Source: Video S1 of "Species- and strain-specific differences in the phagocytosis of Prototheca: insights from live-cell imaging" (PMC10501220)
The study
The authors film co-cultures of macrophages with strains of Prototheca, non-photosynthetic algae that infect cattle and humans, and follow over time how the host cells and the algae interact.

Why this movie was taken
It is part of the basic description of one pairing: J774A.1 cells (a mouse macrophage line), activated with PMA, mixed with P. bovis strain HP40, a clinical isolate from bovine mastitis, at three algal cells per macrophage. No inhibitor or opsonization is mentioned for it. Grey is the transmitted-light image; red is LysoTracker Red (LTR), a dye for acidic compartments, which the authors use to follow early phagosome maturation. Single panel, ×20 objective. The printed clock runs from 00:00:00 to 01:00:00 (read as h:min:s); 121 frames fit the stated 30 s interval, though the paper also describes 3 min imaging for some experiments. Scale bar 20 µm.

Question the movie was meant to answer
How do the macrophages and algal cells interact over one hour, and does the LTR signal change, when and where?

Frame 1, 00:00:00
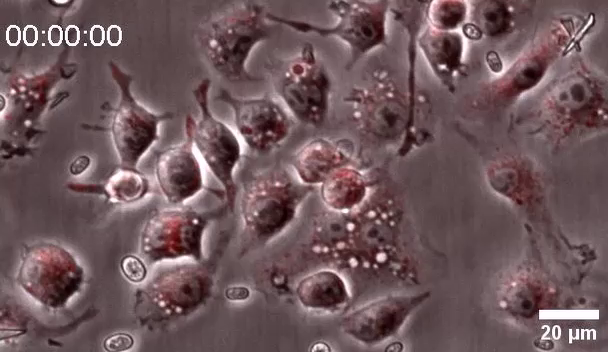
Two partners share this dish: J774A.1 macrophages, phagocytes that crawl, probe with protrusions and engulf particles, and P. bovis, a walled, non-photosynthetic alga with no visible means of propulsion, so contact depends mostly on the macrophages. In general, surface receptors recognise the wall, actin pushes membrane around the particle, and the sealed phagosome acidifies as V-ATPase pumps in protons and endosomes and lysosomes fuse with it. LTR accumulates in acidic compartments, so a signal around or inside an alga-containing vacuole would report that maturation. Without added opsonins, recognition probably relies on the wall itself.

At the start, the encounter has hardly begun. The algae, ovals up to roughly 10 µm long with sharp walls and granular contents, mostly lie free between macrophages and carry no LTR; one sits just beside two cells without clearly being enclosed. The macrophages are already active and varied: some are spread or drawn into long processes, others rounded. LTR marks scattered puncta and perinuclear clusters, the resting endolysosomal pool, strongest in a band across one cell. One macrophage holds a small LTR-rimmed vacuole whose content is unclear. Many refractile vesicles, perhaps lipid droplets or vacuoles, lack strong LTR, so brightness in transmitted light alone does not indicate acidity.

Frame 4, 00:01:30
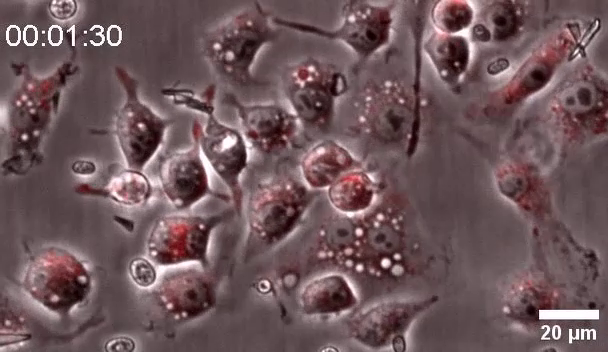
The first encounter seems to be forming at the edge of the large, vesicle-rich macrophage. A free alga tumbles, turns nearly end-on, and travels several micrometres to lie beside the cell's thin dark processes, next to a round, clear compartment that has become more distinct and resembles a macropinosome. By 01:30 the alga appears to touch a process, but nothing shows enclosure. Other unattached algae also turn in place, which suggests passive motion in the medium; my earlier statement that contact depends mostly on the macrophages therefore underweights drift. A tug by an unseen protrusion remains possible.

The alga wedged between macrophages at the upper right loses its bright outline and darkens, perhaps from tighter contact, early enclosure or a tilt out of focus.

LTR stays in the pre-existing endolysosomal pool, and no alga has gained a rim. If contact has begun, acidification has not visibly followed. The bright patch appearing abruptly over one elongated macrophage lacks LTR and cannot yet be called a phagosome.

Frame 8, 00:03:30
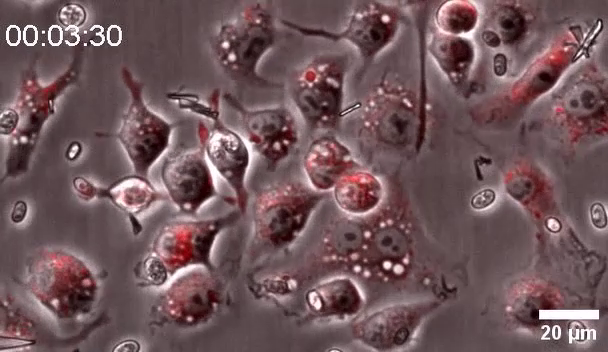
The macrophages have moved from contact to capture. On the elongated macrophage, the unexplained bright patch from 01:30 resolves into what look like two or three algal bodies or lobes at its upper edge. Over the next 90 s they shift into the cell's outline, which closes smoothly over them. This is probably rapid engulfment, though algae lying on top of the cell could look similar. Beside the macrophage with the LTR band, contact lasts until 03:00, then thin dark folds curl around the alga's outer side by 03:30, probably an actin-driven phagocytic cup. The alga at the edge of the vesicle-rich cell is covered by ruffles from 02:00.

Blurred rings followed by sharp algae on or near cells suggest that algae settle from the medium, so sedimentation supplies many contacts.

The engulfed-looking bodies lack an LTR rim, so acidification probably lags uptake. The tint on the alga at the rounded macrophage's LTR-bearing process may come from overlying cytoplasm.

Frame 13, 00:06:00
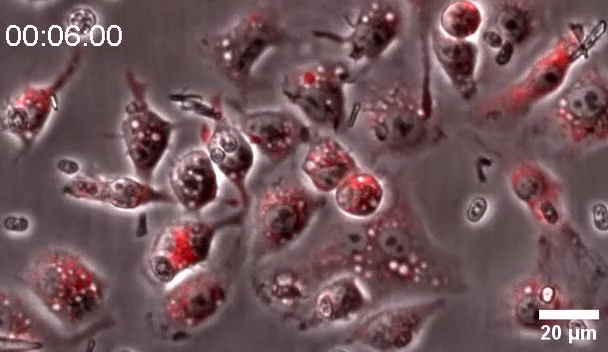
Several macrophages now complete or nearly complete uptake. In the cell with the LTR band, the folds seen at 03:30 are followed within 30-60 s by the alga's darkening and inward shift. By 06:00 the cell margin runs smoothly around it, supporting the cup reading. The rounded macrophage first becomes almost spherical, then from 04:30 pushes out clear blebs and ruffles on its alga-facing side. Its body flows along the process, enclosing the alga in a continuous, flatter cell, probably by actomyosin contraction followed by actin-driven spreading. At the left edge, another macrophage shortens around its alga by about 04:30, and the alga on the trailing process at the right loses its bright outline and settles within its host's outline.

The elongated macrophage now shows two distinct walled bodies inside its contour, strengthening the engulfment interpretation.

LTR near several captured algae remains punctate or diffuse, with no convincing new rim. Tint beside them may simply reflect surrounding endolysosomes gathered as cells contract, so acidification still appears to trail capture.

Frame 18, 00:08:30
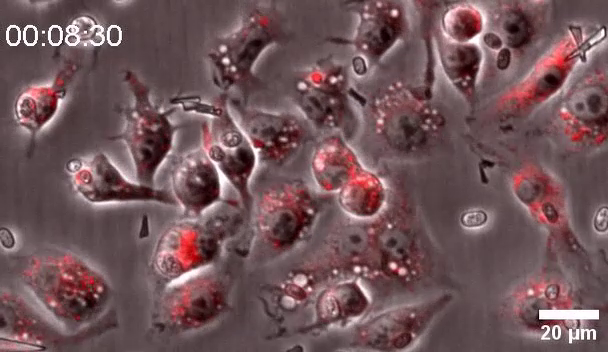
Phagosome maturation now probably becomes visible. In the macrophage that rounded up and flowed along its process, LTR condenses from a diffuse tint into a ring around the small walled body near its front, clear by 07:30 and strongest at 08:30. V-ATPase pumping and fusion with endolysosomes probably produce it. LTR was already nearby at 03:30, so the delay after uptake cannot be timed. Puncta sharpen across the field from 07:30, so refocusing may exaggerate the change. The alga at the edge of the vesicle-rich cell also takes on LTR, beside enlarging clear vacuoles that lack it.

Maturation is not synchronous: the two bodies in the elongated macrophage remain unringed, and the alga in the LTR-band cell carries at most a faint tint, chiefly on the side facing that cell's abundant acidic compartments, where glare could contribute.

Capture has not exhausted the macrophages. The LTR-ringed cell shortens into a broad wedge while extending ruffles, and a drifting second alga reaches its front by 08:30. The left-edge macrophage rounds tightly around its alga.

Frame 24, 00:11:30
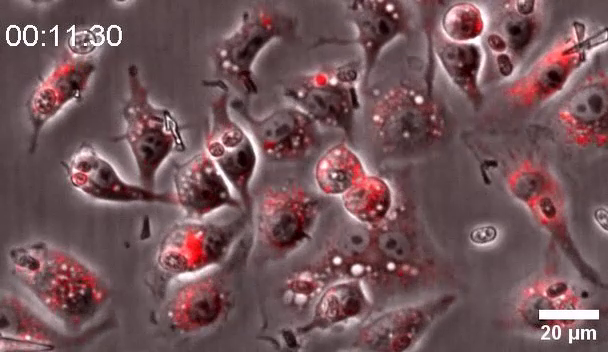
Capture and maturation now overlap within single macrophages. The cell with the LTR-ringed phagosome throws ruffles around its second alga at 09:00 and has it inside its outline by 09:30, a roughly one-minute uptake. The two algae then lie side by side: the first keeps its ring, while the newcomer shows at most a faint tint by 11:30. Since both share one cytoplasm and nearly one focal plane, each phagosome probably acidifies on its own schedule, which supports a real lag after uptake.

LTR is also spreading to earlier captures. The walled bodies in the elongated macrophage gain faint rims, and a weak tint reaches the upper-right algae, favouring enclosure there. The alga in the LTR-band cell now carries a faint rim even on the side away from the band, so it is maturing too.

The left-edge macrophage re-elongates with its alga, now LTR-tinted, so its rounding was transient. Its other end reaches a round, rosette-like alga about 9 µm across, divided into several lobes and still LTR-negative. It is probably a sporangium; Prototheca reproduces by releasing endospores from such bodies (PMC7025567). New algae also reach the large lower-left macrophage, the cell with the bright LTR globule and the rounded pair.

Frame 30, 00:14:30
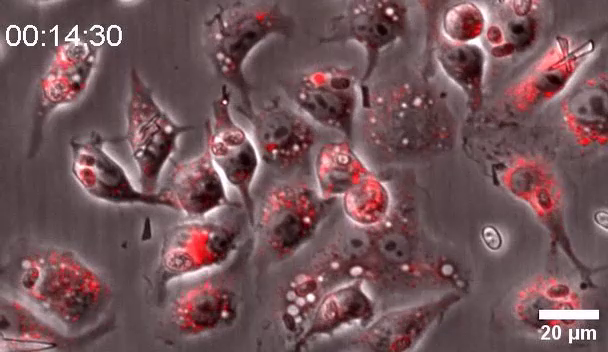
Phagosome maturation is catching up with capture. In the macrophage holding two algae, the newcomer engulfed at 09:30 gains a faint LTR rim by about 12:30 and a clear tint by 14:30, beside its already ringed neighbour. That puts visible acidification roughly 3-5 min after uptake here, probably as V-ATPase and endolysosomal membrane arrive; a refocus at 12:00 sharpens the rim but the signal was already rising. The alga in the LTR-band cell, inside by about 06:00, now has an LTR loop all the way round from about 13:00, so it is not an exception. Rims also strengthen around the elongated macrophage's two algae and the upper-right pair.

Uptake continues. The cell with the bright LTR globule rounds smoothly over its alga, the globule now against it, though fusion is not shown. The lower-left macrophage encloses its alga. The vesicle-rich cell draws in a second alga, dark and unlabelled among the clear vacuoles, and the left-edge cell spreads over the sporangium-like rosette.

At the vesicle-rich cell's far tip, ruffles fold up by about 13:30 and leave a round, clear, LTR-negative vacuole by 14:30, probably a macropinosome. An angular, non-algal particle slides over another macrophage and may only lie on top.

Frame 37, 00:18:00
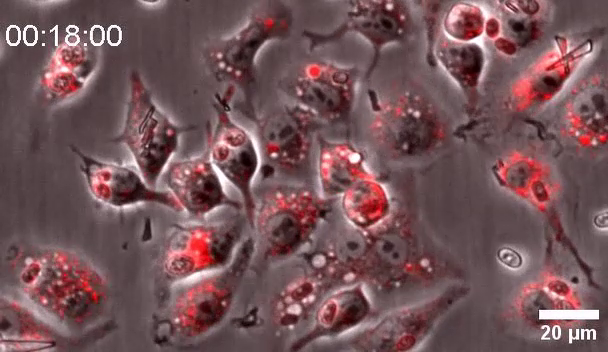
The macrophages shift from catching algae to processing them: LTR now rims or tints most internalised algae. In the two-alga cell, the newcomer approaches its older neighbour's LTR level, while the front ruffles consolidate into a tapered process by 16:00-18:00. The left-edge macrophage closes over the rosette-like alga and lines it with LTR by 16:00-17:00, which supports enclosure, then retracts its tail and rounds up again. The ring around the LTR-band cell's alga keeps strengthening.

The slow case is instead the alga beside the bright LTR globule. Inside since about 12:30, it gains only a weak tint, so a large acidic compartment next door does not ensure delivery to the phagosome.

A broad, flat macrophage appears to enter mitosis. Its nuclear outline is gone by 16:30, irregular dark clumps, probably condensing chromosomes, collect in its centre by 18:00, and the cell draws in its edges; animal cells generally round up as they enter mitosis (PMC7423972).

In the vesicle-rich macrophage, clustered clear vacuoles become fewer around 17:30-18:00, probably through fusion or shrinkage. A remaining free alga only drifts, so capture is limited by contact there.

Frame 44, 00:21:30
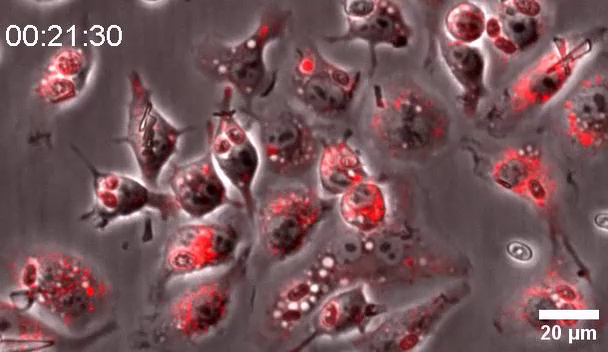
Maturation is now deepening in phagosomes that are already acidic. The ring around the LTR-band cell's alga, visible since about 13:00, brightens steadily to 21:30 while the adjoining LTR mass persists, which fits gradual fusion better than wholesale merging. The alga beside the bright globule, enclosed by about 12:30, only begins to gain clear LTR along one edge by 21:00-21:30, so delivery there is slower rather than blocked.

In the broad macrophage entering mitosis, the dark chromosome material gathers by 21:00 into a band through the cell centre and LTR puncta lie around the edge, as expected of a cell approaching metaphase.

On the upper cell of the rounded pair, the bright body at 18:00 turns back into a walled alga inside the outline within about a minute and is LTR-tinted by 21:30, so the alga that settled there at 09:00 was probably engulfed and had only tilted. At the top edge, another alga reaches a macrophage by 20:00, without clear enclosure.

From 19:00 the two-alga cell's ruffles repeatedly unfold beneath its phagosomes without catching an alga. The vesicle-rich cell again holds many clear, LTR-negative vacuoles, so the decline at 18:00 was transient.

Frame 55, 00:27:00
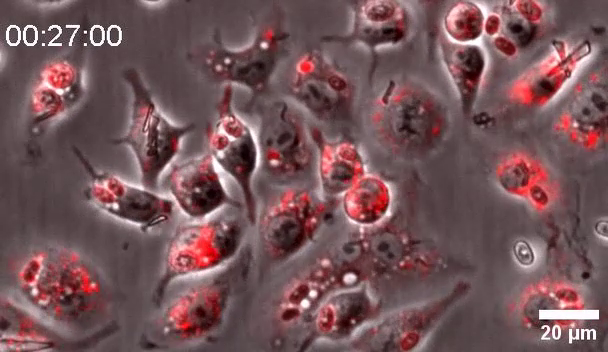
Uptake is now sparse, and the macrophages mostly process cargo and reorganise. The top-edge alga, not clearly enclosed at 21:30, lies within its host's outline by 27:00 with an LTR tint, so it was probably engulfed and has begun acidifying. Most earlier phagosomes keep their LTR, with no obvious loss of acidity.

The two-alga cell repolarises: its ruffles fold back by about 25:00, and its body flows into the broad process at the opposite end, leaving both LTR-positive phagosomes at the rear. A small, clear, LTR-negative vesicle appears beneath them where the ruffles had folded, perhaps a macropinosome. An angular, non-algal particle swings against the cell's new leading end but is not engulfed.

The dividing macrophage holds at metaphase. Its chromosomes form a dark plate across the cell from about 22:30, no nuclear outline returns, and acidic puncta stay at the periphery, presumably excluded by the spindle.

In the vesicle-rich cell, clear vacuoles give way to fewer, larger ones, probably by fusing with each other, after brief ruffling near its nuclei. A free alga only turns in place, still out of reach.

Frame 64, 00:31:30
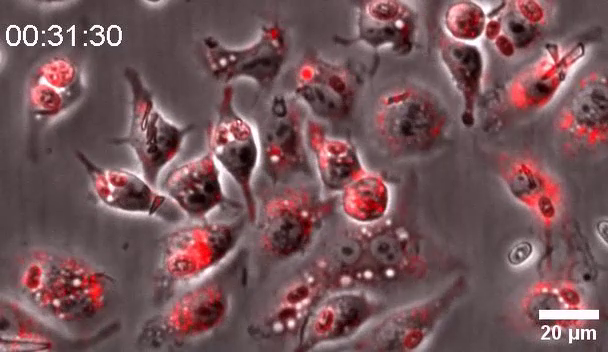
The macrophages capture no new algae here. They keep processing those inside while membrane ruffling and vacuole turnover continue. Phagosomes largely retain LTR and the algae remain visible as discrete bodies, so sustained acidification has not produced obvious digestion.

Non-algal particles also engage the cells. The angular one at the two-alga cell's leading end pivots by about 29:00, then stays at the tip and is LTR-tinted by 31:30, which suggests firm adhesion or partial wrapping. On the broad, round macrophage, a rod-like particle tilts, shifts inward and is LTR-tinted from about 30:00. This cell is in mitosis, still holding a dark metaphase plate, and its acidic vesicles are crowded at the periphery just under the rod, so overlap is more likely than uptake.

In the vesicle-rich cell, the large clear vacuole gives way by about 29:00 to a row of smaller ones below its nuclei, so the coalescence noted at 27:00 is reversible, perhaps through shrinkage or fission. A clear, LTR-negative vacuole appears beside the top-edge cell's alga by 29:00, probably a macropinosome. The alga-bearing macrophage at the right elongates, carrying its LTR-positive phagosome into the narrowing end.

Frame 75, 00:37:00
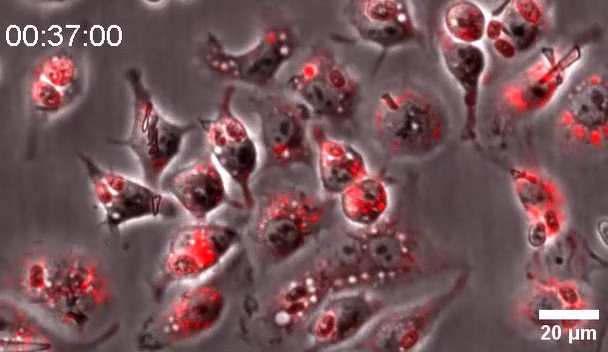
Capture resumes because contact does. The free alga beside the right-hand, alga-bearing macrophage drifts several micrometres, reaches the cell's narrow end by about 35:00 and lies against it by 37:00, still LTR-negative. Adhesion or early wrapping is likely, perhaps aided by thin processes, but enclosure is not yet shown.

Ruffling links more directly to vacuole formation here. The macrophage with the LTR globule folds up a ruffle at 32:30-33:30, and by 34:00 a clear, LTR-negative vesicle sits at that edge, probably a macropinosome. In the vesicle-rich cell, small vacuoles line up in an arc, perhaps along microtubules, with a larger one at the alga-bearing end.

The two-alga cell spreads and ruffles near its new front. The angular particle there stays but loses its LTR tint, so I now favour surface adhesion over an acidified wrap. The rod on the round macrophage pivots toward the cell edge, leaving its uptake uncertain. Algal phagosomes largely keep their LTR.

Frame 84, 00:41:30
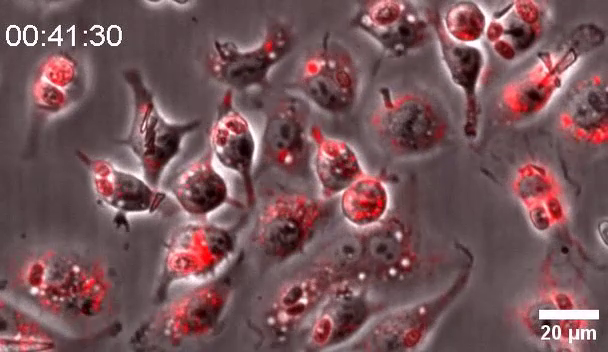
Capture is probably completed at the right-hand macrophage, now holding two algae. The newcomer still lay against its narrow end at 37:00; by about 39:00 the cell has drawn up around it, and by 41:30 both bodies sit side by side in a shorter, blunter cell. LTR surrounds the newcomer, but much of it may be neighbouring endolysosomes, so its acidification is not yet clear.

The original two-alga cell is still ruffling without catching algae. A dark fold projects from its flank at 38:00, collapses by 40:00, and another appears by 41:30. The cell narrows between bursts, while the angular particle pivots at its tip, still only adherent. The rod on the broad, round macrophage now sticks out beyond the cell edge without LTR, which argues against its uptake.

Vacuole turnover continues: the vesicle-rich cell loses the large clear vacuole near its algae by 41:30, whereas the lower-left macrophage gains clear, LTR-negative vesicles, perhaps macropinosomes. Older algal phagosomes keep their LTR.

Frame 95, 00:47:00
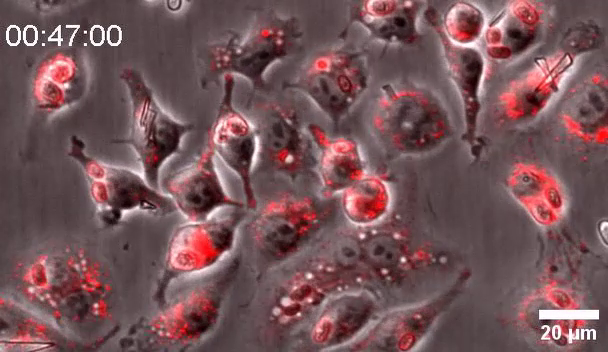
Acidification probably reaches the newest capture. In the right-hand macrophage, LTR now envelops both algae and the cell contracts into a smooth, compact oval, with the change well advanced by about 45:00. The newcomer was drawn in at about 39:00, so its roughly 6 min lag resembles the 3-5 min seen earlier, although crowding in the smaller cell also concentrates surrounding endolysosomes. Algae in the vesicle-rich cell also carry stronger LTR, but the whole field refocuses at 46:30, so this may contribute.

The broad, round macrophage enters anaphase. Its chromosome plate, held since about 22:30, splits at 46:00-47:00 into two dark bars several micrometres apart, which shows that exposure to algae has not stopped this cell from dividing.

Elsewhere the macrophages mainly remodel their edges. The original two-alga cell ruffles on one flank around 43:30-44:00, then on the other at 46:00-47:00, without catching an alga. Its leading cytoplasm spreads past the angular particle, which now lies over the cell without gaining LTR. The crescent-shaped macrophage spreads, probably through renewed actin-driven protrusion.

The free alga at the far edge stays out of reach; internalised algae remain discrete bodies.

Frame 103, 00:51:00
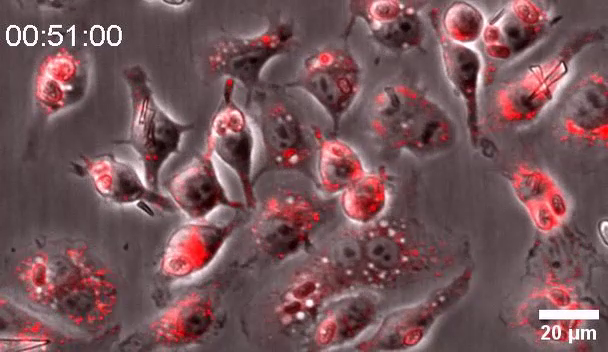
One macrophage carries division forward while the others reshape around cargo they already hold. In the mitotic cell the two chromosome bars move apart to about 13 µm by 48:30, LTR puncta cluster behind them and near the cell edge, and the cell flattens and indents between them by 51:00: late anaphase to telophase.

No new alga is captured. The original two-alga cell's ruffle collapses by 48:30, its body rounds up, and its tail thins, probably by actomyosin contraction. The angular particle slips from over the cell to its side by 50:30, still without LTR, confirming that it was only adherent. The cell with the LTR band retracts its rear process by about 50:30, yet its ringed alga and the intense LTR mass stay side by side, so contraction does not disturb these compartments.

The lower-right macrophage sends a thin, folded sheet toward the compact two-alga neighbour, probably an actin-driven lamella.

In the lower-left cell, many clear vesicles disappear while LTR puncta become more widespread; vesicles may be fusing with acidic endolysosomes, although focus could contribute. The older algae remain discrete and mostly LTR-associated, so acidification persists without visible breakdown.

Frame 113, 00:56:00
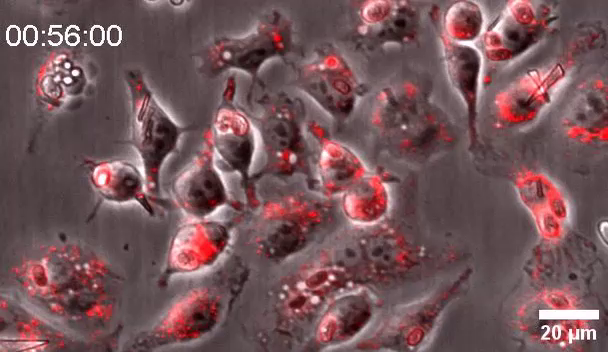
An alga probably opens inside its host. In the left-edge macrophage, the rosette-like body engulfed by about 16:00 is round and strongly LTR-positive at 51:30. At 52:00, one frame later, its outline and LTR are gone and several separate, dark-walled bodies lie in its place, fanning into the cytoplasm. This looks like a sporangium releasing endospores, as Prototheca does when it reproduces (PMC7025567), though swollen host vacuoles could look similar. The second alga's phagosome loses LTR at 53:00-53:30. By 54:00 the small bodies turn very refractile, LTR survives only along one side, and rounded blebs appear. Neighbouring cells keep their LTR, so bleaching or focus does not explain the loss. The order suggests that the release breached the first phagosome and injury then spread; an angular particle lodged against the second phagosome is another possible cause of damage. Death is not shown.

In the original two-alga cell, one phagosome's content turns refractile from 53:30 inside a persisting LTR rim, probably because the rounding cell tilts its alga.

The two sets of chromosomes in the dividing macrophage stay apart as its edges spread. In the vesicle-rich cell, large clear vacuoles reappear by 52:00 and shrink by 56:00. The lower-centre macrophage extends a ruffled lamella. No new alga is captured.

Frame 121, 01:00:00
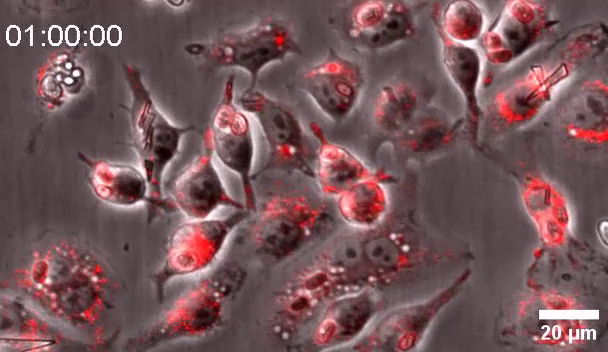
The macrophages end the hour loaded with algae, most of them intact-looking, and capture no more. The left-edge macrophage does not regain LTR. The small refractile bodies, probably released endospores, stay clustered beside the remaining alga, blebs fade into a faint swollen rim, and the host becomes almost motionless, unlike its neighbours. Lasting injury or death is therefore likely, though no viability marker confirms it, and nothing leaves the cell.

The broad macrophage appears to complete cytokinesis. From about 57:30 a cleft deepens between its two lobes, each holding LTR puncta and dark nuclear material, so the separated chromosome sets of 47:00-51:00 now lie in two daughter cells or nearly so.

In the original two-alga cell, the refractile content fades by 57:30 and two LTR-positive bodies are again distinct by 01:00:00, supporting tilt or lensing over digestion. The flat macrophage beside the elongated one gathers its ruffles into a compact, LTR-bearing tip, and the lower-centre macrophage folds back its lamella, where clear, LTR-negative vesicles appear, probably macropinosomes.

Over the hour, then, contact led to rapid uptake, then staggered, mostly sustained LTR acquisition. Only one alga visibly changed inside its host, and by opening rather than by being digested.

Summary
J774A.1 macrophages capture walled algae that largely drift or settle within reach. Ruffles or cups, probably actin-driven, then close around each alga, and endolysosomal fusion and V-ATPase pumping probably acidify the phagosome. Contacts appeared by 01:30 and cup-like folds by 03:30; several algae were inside by 06:00. In one cell, a second alga went from ruffling contact to apparent enclosure between 09:00 and 09:30 and gained LTR within 3-5 min. LTR formed a clear ring around one alga by 07:30-08:30 and marked most internalised algae by 18:00-21:30. The alga in the LTR-band cell, inside by about 06:00, had a faint rim by 09:30-11:30 and a full one by 13:00, whereas an alga enclosed at 12:30 beside a bright LTR globule stayed dim until about 21:00. Later uptake was sparse and followed new contacts, as at about 39:00. One alga-free macrophage went through mitosis: nuclear outline lost by 16:30, metaphase plate from 22:30, anaphase at 46:00-47:00 and a cleft by 57:30. Most phagosomes kept LTR to 01:00:00. In one host a rosette-like alga, probably a sporangium, opened at 52:00 and the host then lost its LTR.

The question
The movie answers this partly. It clearly shows contact-limited uptake, mostly within 15 min, with algae retained and no visible digestion or exit from a host. LTR does change, first around individual algae at 07:30-08:30, then around most internalised algae by 21:30, persisting at 41:30 and 01:00:00. Free algae remain LTR-negative at 21:30 and 41:30, so the signal depends on association with a host. However, LTR also rises several-fold in an alga-free macrophage over the first 20 min or so, which may reflect continuing dye loading, and refocusing at 07:30, 12:00 and 46:30 sharpens rims. Phagosomal LTR therefore partly rises with the whole cell. Without a membrane marker or calibrated pH, sealing, exact lag and degree of acidification remain uncertain, as does the viability of most algae.

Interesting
1. The left-edge macrophage carries an alga and a rosette-like body engulfed by about 16:00. Between 51:30 and 52:00 the rosette gives way to several separate small bodies, the second phagosome loses LTR by 53:30, and the host blebs and becomes nearly motionless. Prototheca releases endospores from sporangia (PMC7025567), so a sporangium probably opened inside its phagosome and breached it; swollen vacuoles or damage from an angular particle held in the same cell are alternatives. The sequence is convincing, the cause less so, and it is one cell. An algal wall stain, galectin-3 and a membrane-integrity dye would test it.

2. Phagosomes acidify on different schedules. The newcomer in the two-alga cell gained LTR within 3-5 min, while the alga pressed against the bright globule needed roughly 9 min. Fusion competence, incomplete sealing or wall properties could limit delivery. I am fairly confident of the asynchrony, less of its cause. A sealing assay plus Rab5, Rab7 and LAMP1 reporters would separate these.

3. Clear, LTR-negative vacuoles arise near ruffles, and those in the vesicle-rich cell repeatedly coalesce, shrink and reappear beside acidic phagosomes. They may be macropinosomes, perhaps promoted by PMA, largely kept apart from the algal route. Confidence is moderate; fluorescent dextran, ruffling or PIKfyve inhibitors and no-PMA controls would test this.

